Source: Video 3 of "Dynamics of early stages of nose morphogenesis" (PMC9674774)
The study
The author films living chicken embryos by time-lapse microscopy, from the flat blastodisc to the formation of the nasal pit, and measures tissue movements to ask where the nose territory comes from and what mechanical events accompany its formation.

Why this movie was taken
It covers an early stage, before neurulation, and supplies data for Fig. 2. It shows the anterior part of an unstained, untreated blastodisc in white light (no fluorescence), so grey levels reflect only tissue contrast and relief. At early stages embryos are removed from the egg and filmed on a flat Petri dish. Single panel, dorsal view (the supplied caption is cut off after "Dorsal"), with the mouth sector to the left. Stated magnification 10X; scale bar 400 µm. Labels in the last frame, absent from the first, read Mouth, Ocular territory, Nasal territory, Nt and Chord; they name presumptive regions as the author assigns them. "Nt" probably means nasal territory, but this is unsure. No clock is printed; frame interval and duration are unknown.

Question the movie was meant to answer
How does the tissue in the anterior blastodisc move and change shape before neurulation, and what pattern is visible in it?

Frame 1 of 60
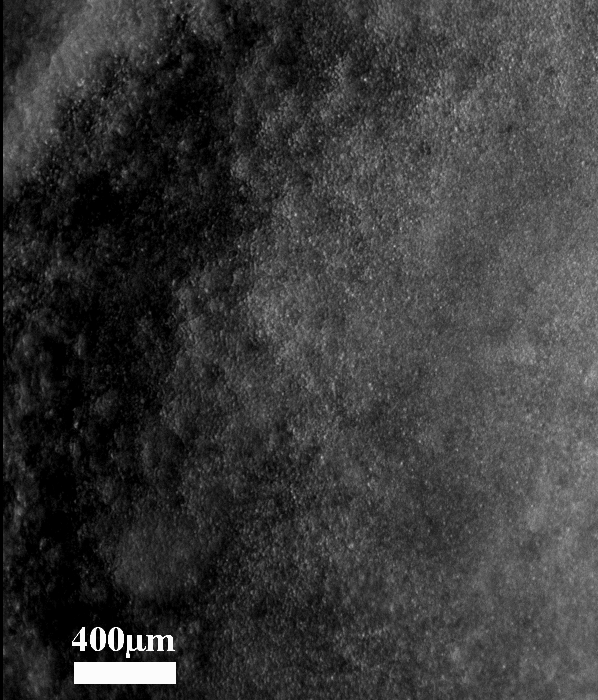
The system is the anterior part of a living chick blastodisc before neurulation, when the future head is still nearly flat. From other work, its upper layer, the epiblast, is an epithelium that will supply neural plate, surface ectoderm and the placodes, including the olfactory one. Beneath it lie a thin hypoblast and, depending on stage, spreading mesendoderm. Toward the rim, the translucent area pellucida gives way to the yolk-rich area opaca. Epithelial sheets like this one reshape as cells exchange neighbours, divide and contract, while expansion at the rim holds the disc under tension. The movie asks how these movements arrange the presumptive mouth, eye and nose regions.

At this moment no neural fold, groove or nasal pit is visible. The tissue toward the disc's interior is fairly even and finely grained, with grains roughly the size expected of cells or yolk-rich cells. Toward the mouth sector it grades into a darker, lumpier zone with an irregular, scalloped border, and a paler band crosses the outer corner. These zones probably reflect differences in thickness, yolk content or relief, though uneven lighting could contribute. Nothing unstained marks fate, so the nasal territory cannot yet be identified, and a single frame cannot show movement.

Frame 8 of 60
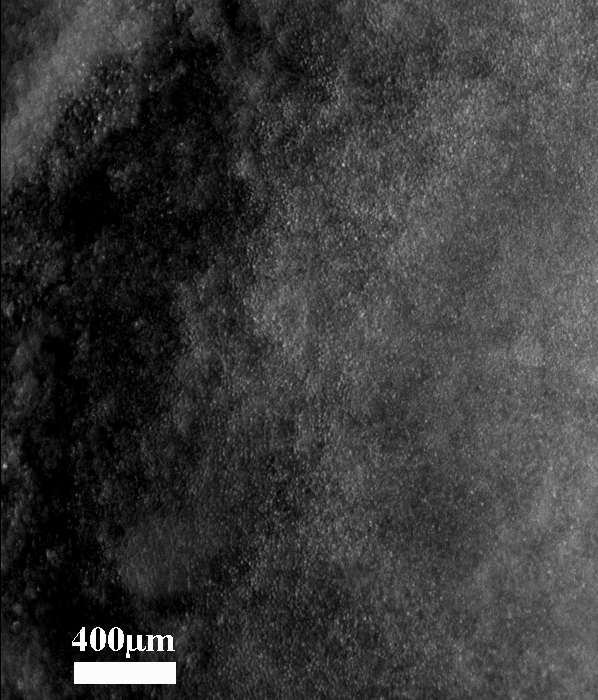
The anterior blastodisc is already converging toward its midline, although its large-scale zones look almost unchanged. The fine grain on one flank travels about 40 µm toward the midline and that on the other about 50 µm, while midline tissue near the mouth-side zone hardly moves. Flank tissue about 2.1 mm apart comes roughly 80 µm closer. Because the two sides move in opposite directions, this is tissue flow and not drift of the dish. In other chick embryos, labelled anterior epiblast cells migrate together toward the head axis before neurulation (PMC9017232), and this is probably the same movement; the unknown frame interval prevents a rate estimate. No fold or groove is resolved yet.

Beside the pale outer band, rounded bodies roughly 20–30 µm across stand out more clearly by the end. They are coarser than the grain of the interior, which fits yolk-laden cells near the inner edge of the area opaca, though nothing identifies them directly. Their texture sharpens and blurs between frames, so small shifts in focus or tissue height explain this better than new cells.

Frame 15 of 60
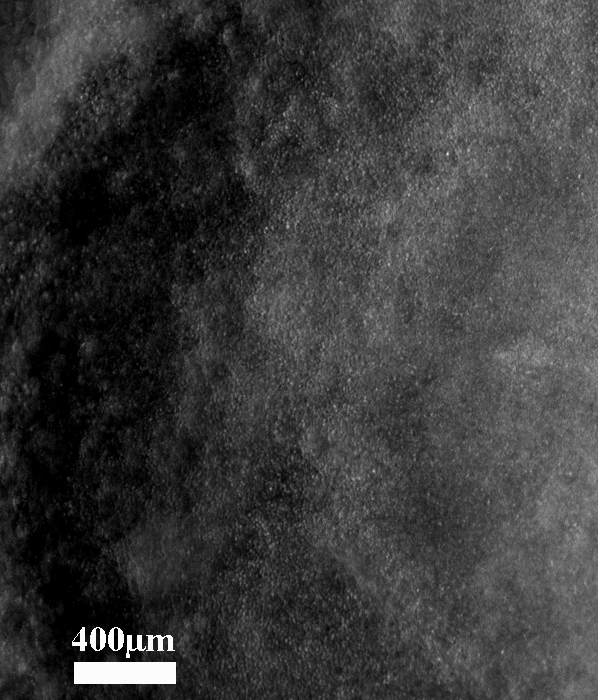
The anterior blastodisc keeps converging, and the shortening is now collecting in narrow zones of the sheet. The flanks come about another 100 µm closer, yet the tissue nearest the axis barely compresses. Along an oblique strip on one side, where an edge between darker and paler tissue sharpens step by step, the visible surface shrinks by roughly a quarter; along a fainter strip on the other side it shrinks by under a tenth. Together they roughly form a chevron pointing mouthward. Tissue flowing in from the flank is therefore probably thickening, bending or sliding under at these strips, which surface movement alone cannot distinguish. No fold or groove has formed.

A small pale axial patch deep in the interior, about 120 µm across and rounded at the start, becomes a streak roughly twice as long, its tip reaching toward the mouth sector. The surrounding grain meanwhile moves about 25 µm the opposite way. The lengthening could be deeper midline tissue, perhaps mesendoderm extending forward beneath the epiblast, but a change in surface tilt could look similar.

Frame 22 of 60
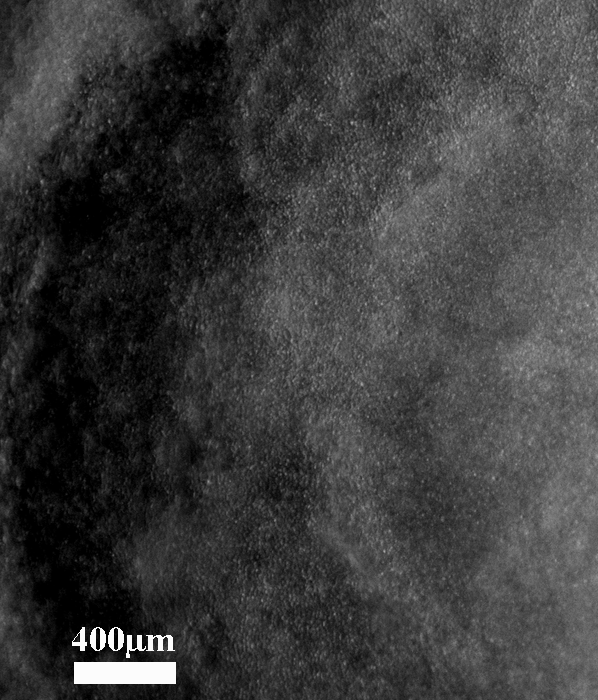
The anterior blastodisc is pressing its flanks into two oblique bands, one on each side of the interior streak, and the faint chevron becomes distinct as a result. Tissue outside the bands moves about 60 µm toward the midline, the flanks close by roughly 120 µm, and the visible surface shrinks by about a third along one band and a fifth along the other. Between them the tissue does not measurably compress. The bands stretch roughly 600–700 µm each and shift only a few tens of micrometres, so they act as zones that receive moving tissue. The paired layout suggests the edge of the future head plate; in other work, columnar elongation of epiblast cells thickens the neural plate, but cell height cannot be read here.

The streak blurs and its tip draws back about 40 µm from the mouth sector, in the same direction as the surrounding grain. This weakens my earlier suggestion of mesendoderm extending forward. A narrow pale line appears at the outer mouth-side margin in the last few frames, possibly a small wrinkle. Neither band has become a fold or pit.

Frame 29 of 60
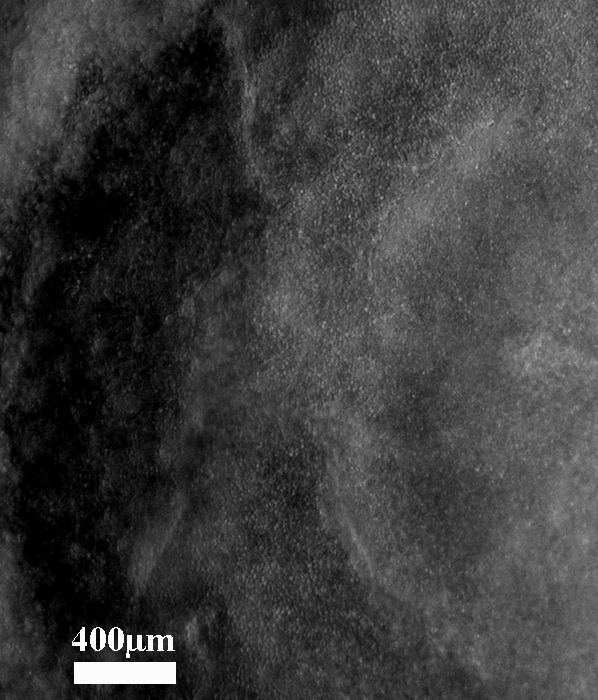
The anterior blastodisc is turning its converging zones into narrow creases. The flanks close by about 115 µm more, and the visible surface shrinks by roughly a quarter to a third along each interior band while the tissue between keeps its area. Along one band, the edge becomes a curved line that lengthens from roughly 150 to 400 µm while shifting only about 30 µm. Flank tissue streaming toward a slower-moving interior would bend or pile up the sheet just there. The opposite band stays broader.

Outside these bands, a faint arc on the mouth side sharpens into a line about 600 µm long and moves roughly 30 µm mouthward. Across the midline, a diffuse pale patch narrows into a shorter oblique streak. This outer pair diverges toward the mouth sector, opposite to the inner chevron, so the four together form a rough, uneven X.

The convergence makes compression a likely cause of the bending, perhaps with local thickening, but neither force nor cell height is measured here. The narrow outer-margin line I noted earlier broadens and dims. No pit or closed fold is visible.

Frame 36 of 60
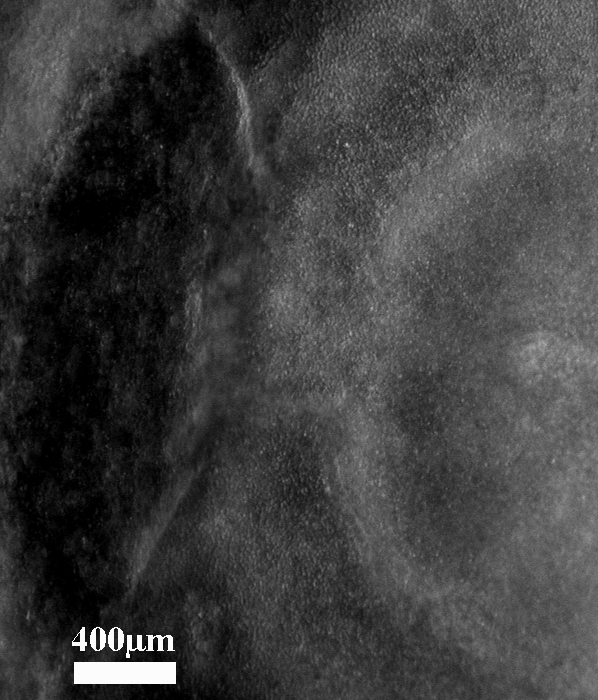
The anterior blastodisc is now concentrating its sharpest relief in the outer, mouth-side pair of creases. One brightens steadily into a continuous, gently curved line, its outer end reaching roughly 100 µm farther mouthward, and the line itself moves about 30 µm mouthward. Its partner across the midline straightens, lengthens from about 400 to 550 µm and advances about 50 µm mouthward and toward the midline. A short new line, about 150 µm long, appears between them, so the edge facing the mouth sector is becoming more continuous. The creases travel with the converging flanks, which close by another 120 µm, so this edge is probably a fold carried by moving tissue, although a thickness step could look similar.

The narrow inner crease I described softens back into a broad band, but tissue still converges there: the visible surface shrinks by about a fifth in one inner band and nearly a third in the other. A second line of convergence starts just beside the midline, where a faint link appears between the outer boundary and the inner bands. Together the bands now frame a rounder interior, perhaps the front of the head plate. The axial patch becomes more compact and draws back about 40 µm, again giving no support for forward-extending mesendoderm.

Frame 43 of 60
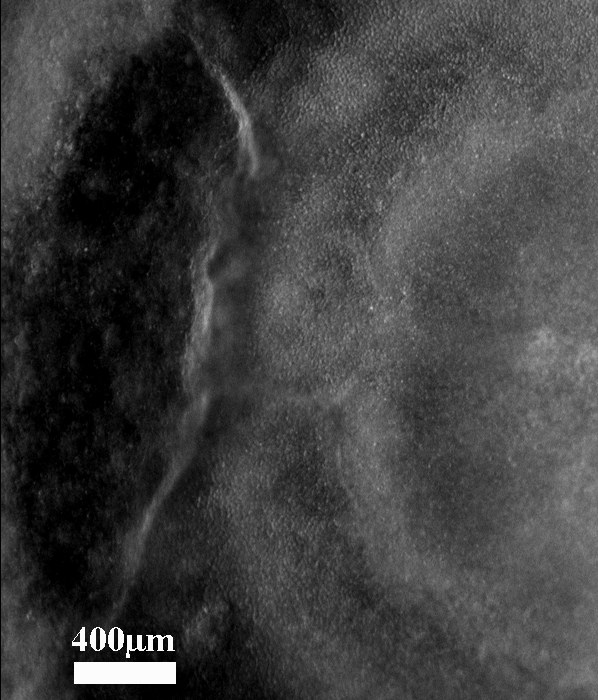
The anterior blastodisc is joining its separate mouth-side creases into one boundary while its flanks keep converging, by about 110 µm in this interval. The short middle line strengthens steadily, growing from about 150 to nearly 600 µm and coming up against the crease on one side of the midline, which itself extends roughly 100 µm outward. Toward the other crease, a gap of about 300 µm remains, bridged only by a faint edge. The boundary also moves: the two outer creases advance roughly 25 and 60 µm mouthward, while the middle line drifts inward. The fold is therefore both spreading along its length and being carried by the tissue. A small notch that develops and persists in the middle segment suggests local buckling, probably under uneven compression.

A fine line about 500 µm long, roughly 200 µm to one side of the axial patch, also becomes more continuous. It links this boundary to the inner bands and partly separates the tissue between them into two lobes. The visible surface shrinks by about a third along it, as tissue from that flank runs up against the slower lobe; no equally clear line forms on the other side. The lobes may foreshadow paired head territories, but their fate is unmarked. The darker tissue beyond could be thin, mesoderm-free proamnion; that is a guess. The inner bands stay broad, and no pit is visible.

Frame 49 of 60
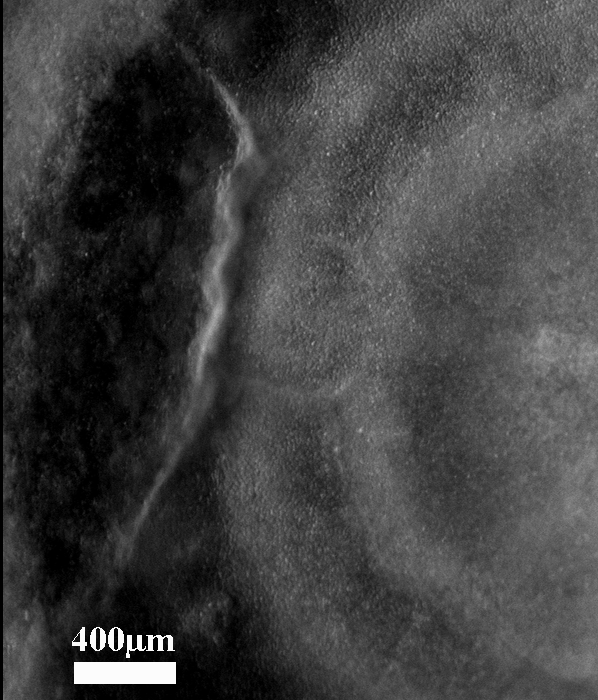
The anterior blastodisc has closed the remaining gap in its mouth-side crease, which now runs roughly 2 mm without an obvious break. The middle segment reaches toward its partner first, a faint granular link appears between them, and then the link sharpens. It joins just beside the partner's inner tip, leaving a corner and a fading spur, as if two separately started bends had been slightly misaligned.

The two sides of this fold are now being driven together. Tissue at the middle segment moves about 40 µm inward while the lobed tissue facing it moves about 20–40 µm mouthward, and the dark strip between them narrows. The outer creases still edge mouthward by roughly 15–25 µm. The single notch I described gives way to several shallow undulations about 150 µm apart, which supports buckling, although forces are not measured. Convergence of the flanks slows, from about 16 to 10 µm per frame, so the fold sharpens most as the wider flow weakens. The far end of the opposite crease fades.

The link beside the midline persists as a smoother arc. The fold's place in front of the neural territory makes it probably the start of the head fold, which in the chick later hinges anterior ectoderm beneath the head (PMC4330794), but no underfolding is visible here. No pit is visible.

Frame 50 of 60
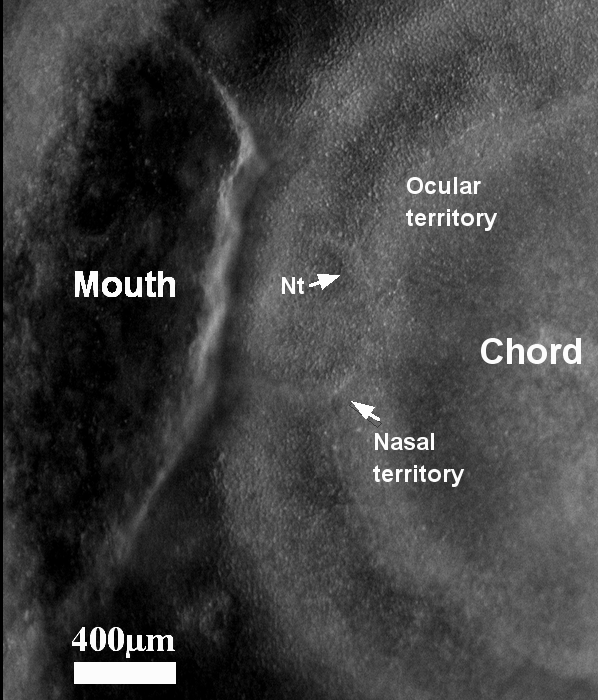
The anterior blastodisc barely changes its relief over this single step, but its flanks still move about 4–8 µm each toward the midline, as in the step before, so convergence has not stopped. The continuous mouth-side fold keeps its course, and its slightly shallower undulations are within the flicker seen earlier.

What is new is the author's labelling. The fold separates presumptive mouth tissue from the nasal, ocular and chord regions, so it may act as an early mechanical boundary between them. The two nasal arrows, taking "Nt" as the second, point about 500 µm apart to either side of the axis. The author's caption says they mark two folds that will eventually form the nares. On one side the arrow meets a short bright crescent where the fine link reaches the inner band; on the other it meets a small darker pocket with a faint pale rim. The nasal territories are thus assigned to places where bends meet, although no pit or marker confirms it.

"Chord", probably notochord, sits by the pale interior patch. This fits axial tissue, which has been drawing away from the mouth sector rather than extending toward it.

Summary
The anterior blastodisc is an epithelial sheet, with other germ layers beneath, that converges toward its midline and turns part of that movement into relief. With no clock, I time events by frame; frames 51–60 only hold frame 50. Convergence is present from frames 1–8, before any fold. Over frames 1–49 flank tissue level with the future lobes goes from about 2.1 to 1.4 mm apart, while the axial region lengthens by nearly a fifth. By frames 15–22 the shortening is concentrated in two oblique bands forming a chevron; the tissue between them hardly narrows. By frame 29 an outer pair of creases completes a rough X. Over frames 29–43 the inner bands broaden around a rounded interior, probably the front of the head plate, and a middle crease lengthens between the outer pair, which is carried mouthward. By frame 49 the last gap closes, making a fold about 2 mm long, as convergence slows. The pale axial patch briefly lengthens mouthward (frames 8–15), then draws back. No nasal pit forms.

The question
The movie answers it well for tissue movement. Both flanks flow toward the axis, one by about 290 µm and the other by about 430 µm, and surface shortening collects along the inner bands, the mouth-side fold and a link beside the midline. The pattern goes from crossing bands (frames 15–29) to a rounded interior with lobed tissue in front (frames 36–43) and a continuous fold bounding the presumptive mouth (frames 49–50). The author's caption calls the movement contraction of the anterior sector and describes the pattern as rings. The two nasal labels lie about 500 µm apart, where bends meet. Labelled chick epiblast cells elsewhere converge similarly on the head axis at 70–110 µm/h (PMC9017232); no rate can be given here. Forces, cell heights and fates are not shown; the labels are the author's assignment.

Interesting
First, the flanks move hundreds of micrometres, yet the tissue between the inner bands narrows little; the bands absorb the difference. The sheet could thicken there, fold, or slide beneath. I am confident of the movement, not of how it is absorbed. Optical sections with membrane labelling would distinguish these, and SOX2 and DLX5 staining would test whether the bands mark the neural plate border.

Second, the mouth-side fold assembles from three creases, and the last junction leaves a corner and spur (frames 36–49). Its middle moves inward while its outer parts move mouthward. Separate weak spots may buckle before one boundary is complete. I am confident of the sequence, not the cause. Laser cuts across each gap before closure would test the stress.

Third, a fine line joins the fold to only one nasal territory (frames 36–50), on the flank that moves farther. Uneven convergence may have made it, or it could be real left–right asymmetry or a result of mounting on a flat dish. Confidence is low. Filming many embryos, both on dishes and in ovo, would show whether it recurs on one side.

